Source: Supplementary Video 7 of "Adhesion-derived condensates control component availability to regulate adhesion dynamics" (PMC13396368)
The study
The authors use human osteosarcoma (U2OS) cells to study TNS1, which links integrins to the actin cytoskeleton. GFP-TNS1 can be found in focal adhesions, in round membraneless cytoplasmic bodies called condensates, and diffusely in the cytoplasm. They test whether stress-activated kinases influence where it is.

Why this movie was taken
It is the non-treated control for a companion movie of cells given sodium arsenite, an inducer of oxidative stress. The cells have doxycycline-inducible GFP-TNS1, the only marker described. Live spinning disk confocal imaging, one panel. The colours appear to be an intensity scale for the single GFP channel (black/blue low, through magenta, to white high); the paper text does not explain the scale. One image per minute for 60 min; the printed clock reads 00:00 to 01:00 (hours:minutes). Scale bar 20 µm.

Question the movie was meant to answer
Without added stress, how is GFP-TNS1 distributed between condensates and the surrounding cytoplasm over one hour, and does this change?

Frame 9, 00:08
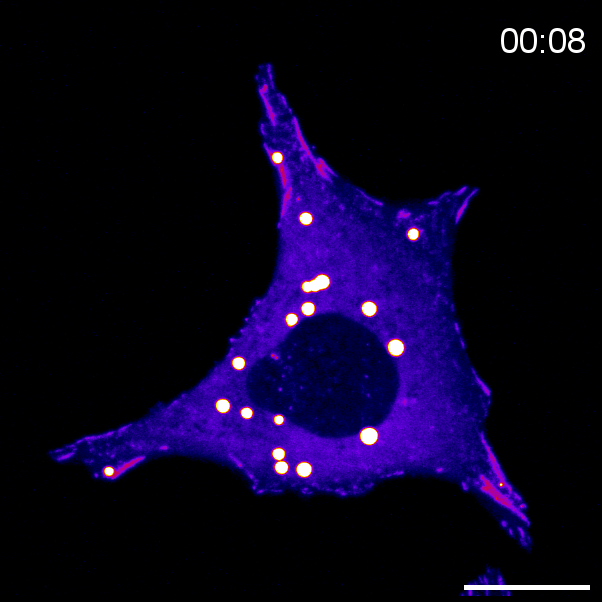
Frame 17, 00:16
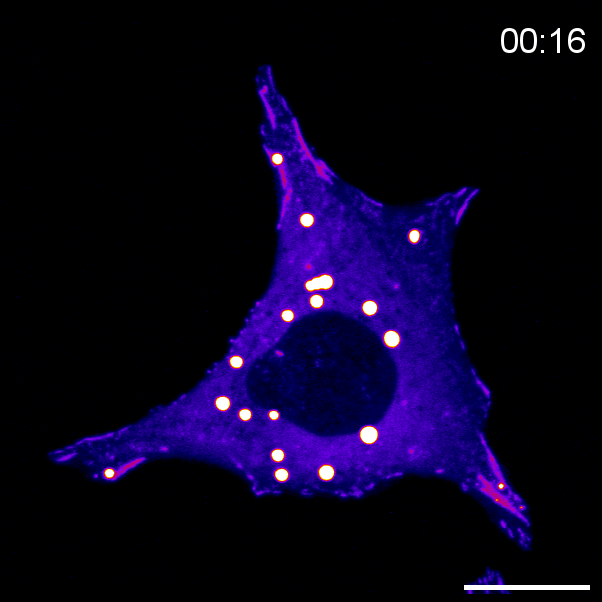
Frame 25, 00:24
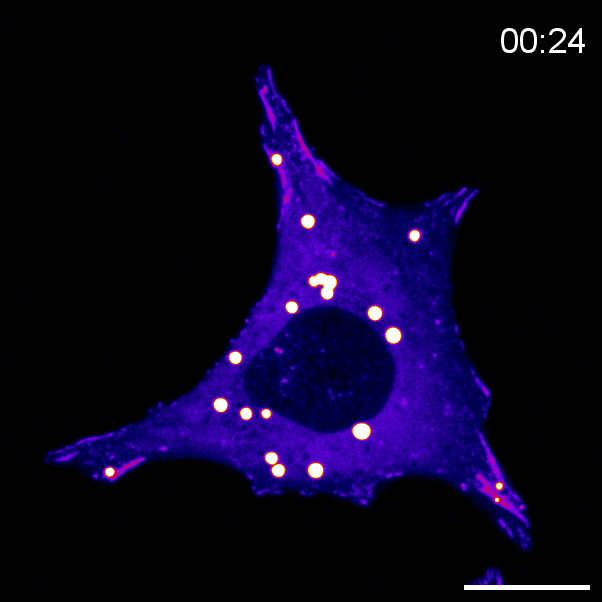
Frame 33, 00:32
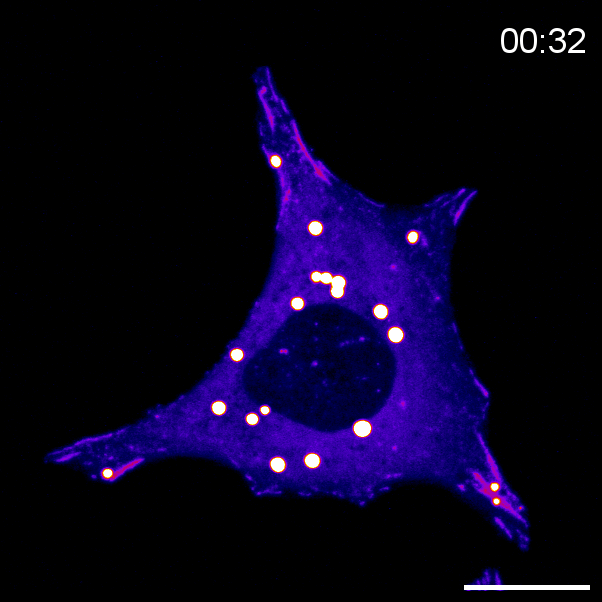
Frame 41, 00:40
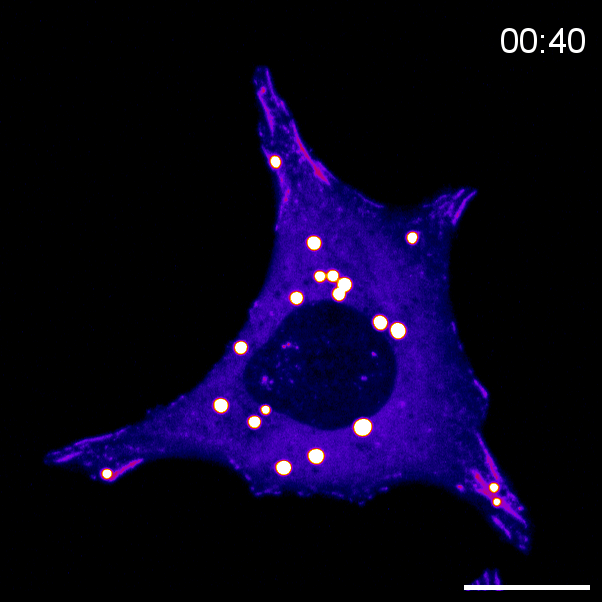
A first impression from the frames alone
Small TNS1 bodies are born at adhesions and grow there, while one nearby spot fails. One bright point appears among the adhesions by about 00:06-00:07 and a second by 00:16. Both enlarge in place, to about 1.7 and 1.6 µm by the notes' measurements, while a third tiny spot never grows and fades by about 00:55. Neither growing body visibly arrives from the cytoplasm. This suggests that adhesions can seed or feed condensates, with a size or supply threshold that decides survival. Direct transfer from adhesion to condensate is inferred, not seen.

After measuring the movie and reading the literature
Tensin droplets form and grow beside adhesions
In one arm of one untreated cell, two tiny tensin-1 spots appear among the cell's attachment sites and swell into droplets over an hour, a kind of birth the source paper already reports, while the visible protein in the rest of that arm does not fall as they grow.

What could not be tested comes first. The movie is one channel at display scale, clipped inside the bodies, with no z-stack or photoconversion. Where the growing material comes from is therefore inferred.

The observation itself holds, for two bodies in one arm of one cell. Both appear among the adhesions and enlarge close to where they start. The first site has a brighter pixel in frame 1, dims, and climbs from frame 7; the second flickers at frame 7 and takes hold from frame 16. They reach apparent diameters of 1.69 and 1.54 µm, with area rising almost linearly. The tracker found no other new growing body in the cell. A third spot brightens briefly and fades.

Birth at adhesions is not new. The source paper speaks of adhesion-derived condensates and offers Video 3 as an example during adhesion disassembly. There I counted 17 new bodies, 13 in the upper quarter of local signal before birth. Fig. 6A includes the two bodies studied here, unmarked. Tensin3 and p130Cas also form droplets at adhesions.

"Seed or feed" needs dividing. Seeding is supported by position, in 2 of 2 bodies by eye, though my automated adhesion mask confirmed only one. Feeding by simple transfer from the neighbouring adhesion is not supported. With a fixed mask, the body area gained about 28-30k display units after frame 11 while the rest of the arm rose slightly, in all nine settings tried. Three measurements limit this. The arm lost signal in the first ten minutes. The nearest ring fell to 0.65, although adhesions in two other arms fell about as much. And adhesions could refill as they pass molecules on. The soluble pool is the likeliest supply, matching the paper's FRAP and its diffusion model.

One test went against the paper's wording as well as my own first account: in Video 3, signal around births fell no more often than around control adhesions (10 of 17 against 65% of 324, p = 0.68). The test is coarse and does not refute the paper.

A survival threshold is not shown: one spot failed here, and three tiny spots in Video 9 persisted about 50 frames. Body 1 also shifted and showed brief shoulder and lobe shapes, so minor fission or fusion may contribute.

What remains is modest: growth curves for two bodies and a signal budget suggesting that adhesions may nucleate more than they supply. Unclipped z-stacks and photoconversion of one adhesion would decide it.

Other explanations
1. Local adhesion disassembly supplies the body (the paper's account). For: early arm-wide fall; in Video 3 several adhesions visibly vanish as bodies form. Against: no loss outside the bodies after frame 11 here. My Video 3 ring test does not separate births from control adhesions: signal fell at 10 of 17 births (median 0.52) versus 65% of 324 control points (median 0.71), p = 0.68. So I cannot confirm or refute birth-linked loss there. About 20% as main source here; likely a contributor to seeding.
2. Bodies descend into focus. Against: sharp points, independent start times, 43-55 min of steady growth, precursors at the sites, other bodies steady. Material rising or falling into the plane remains possible without a z-stack. About 8%.
3. Arrival or splitting from existing bodies. None seen at 1-min sampling; shoulder at frames 26-30 and lobe at frame 58 show minor events later. About 5%.
4. Display artefact. Clipping biases size but cannot make two sites grow while cytoplasm dims slightly (30.3 to 26.4). About 2%.
5. Size or supply threshold for survival: rests on 1 failed spot; 3 Video 9 spots persisted 49-56 frames at 2 to 8-9 px without failing. Not established.

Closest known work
PMC13396368 (source, opened): same protein and birth at adhesions, described with disassembly. I found no growth curve, supply estimate or failed spot in what I read.
PMC12637021 (opened at passages), nearest outside paper: GFP-tensin3 condensates form at adhesion sites and are released into cytoplasm (Fig. 6F, Video 1). There they leave within minutes; here 2 stay close and grow.
PMC12201949 (opened at passages): EGFP-p130Cas droplets emerge from adhesions, move off and sometimes return; mean droplet area is larger at 24 h than at 6 h.
PMC8791637 (opening of abstract only, not opened): Cas and FAK phase separation promotes adhesion formation.
Left as new: the near-linear growth of 2 bodies with no matching loss in the surrounding arm.

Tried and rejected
Whole-cell condensate growth: total body area flat, 2475 to 2514 px.
Birth-linked adhesion fading: not shown in the main movie (0.65 against 0.68 and 0.71 in two control arms) or Video 3 (p = 0.68). This corrects my earlier use of the Video 3 ring ratio of 0.52, which lacked a control.
My first budget (non-body loss 7.0k after frame 11) used a mask that grows with the bodies; the fixed mask shows no loss.
Adhesion-pixel test: body 2's site scored on adhesion; body 1's site scored 'no', probably because its frame-1 pixel was masked as a body, so only 1 of 2 passed. By eye body 1 starts at the tip of the upper adhesion.
Tracker hits checked: Video 8 frame 9 is a touching pair separating; Video 8 frame 22 appears abruptly near the nucleus, origin unclear; Video 9 frame 38 is an existing body re-tracked.
The colour-table residual of 150 in each frame was not traced; probably overlay text.

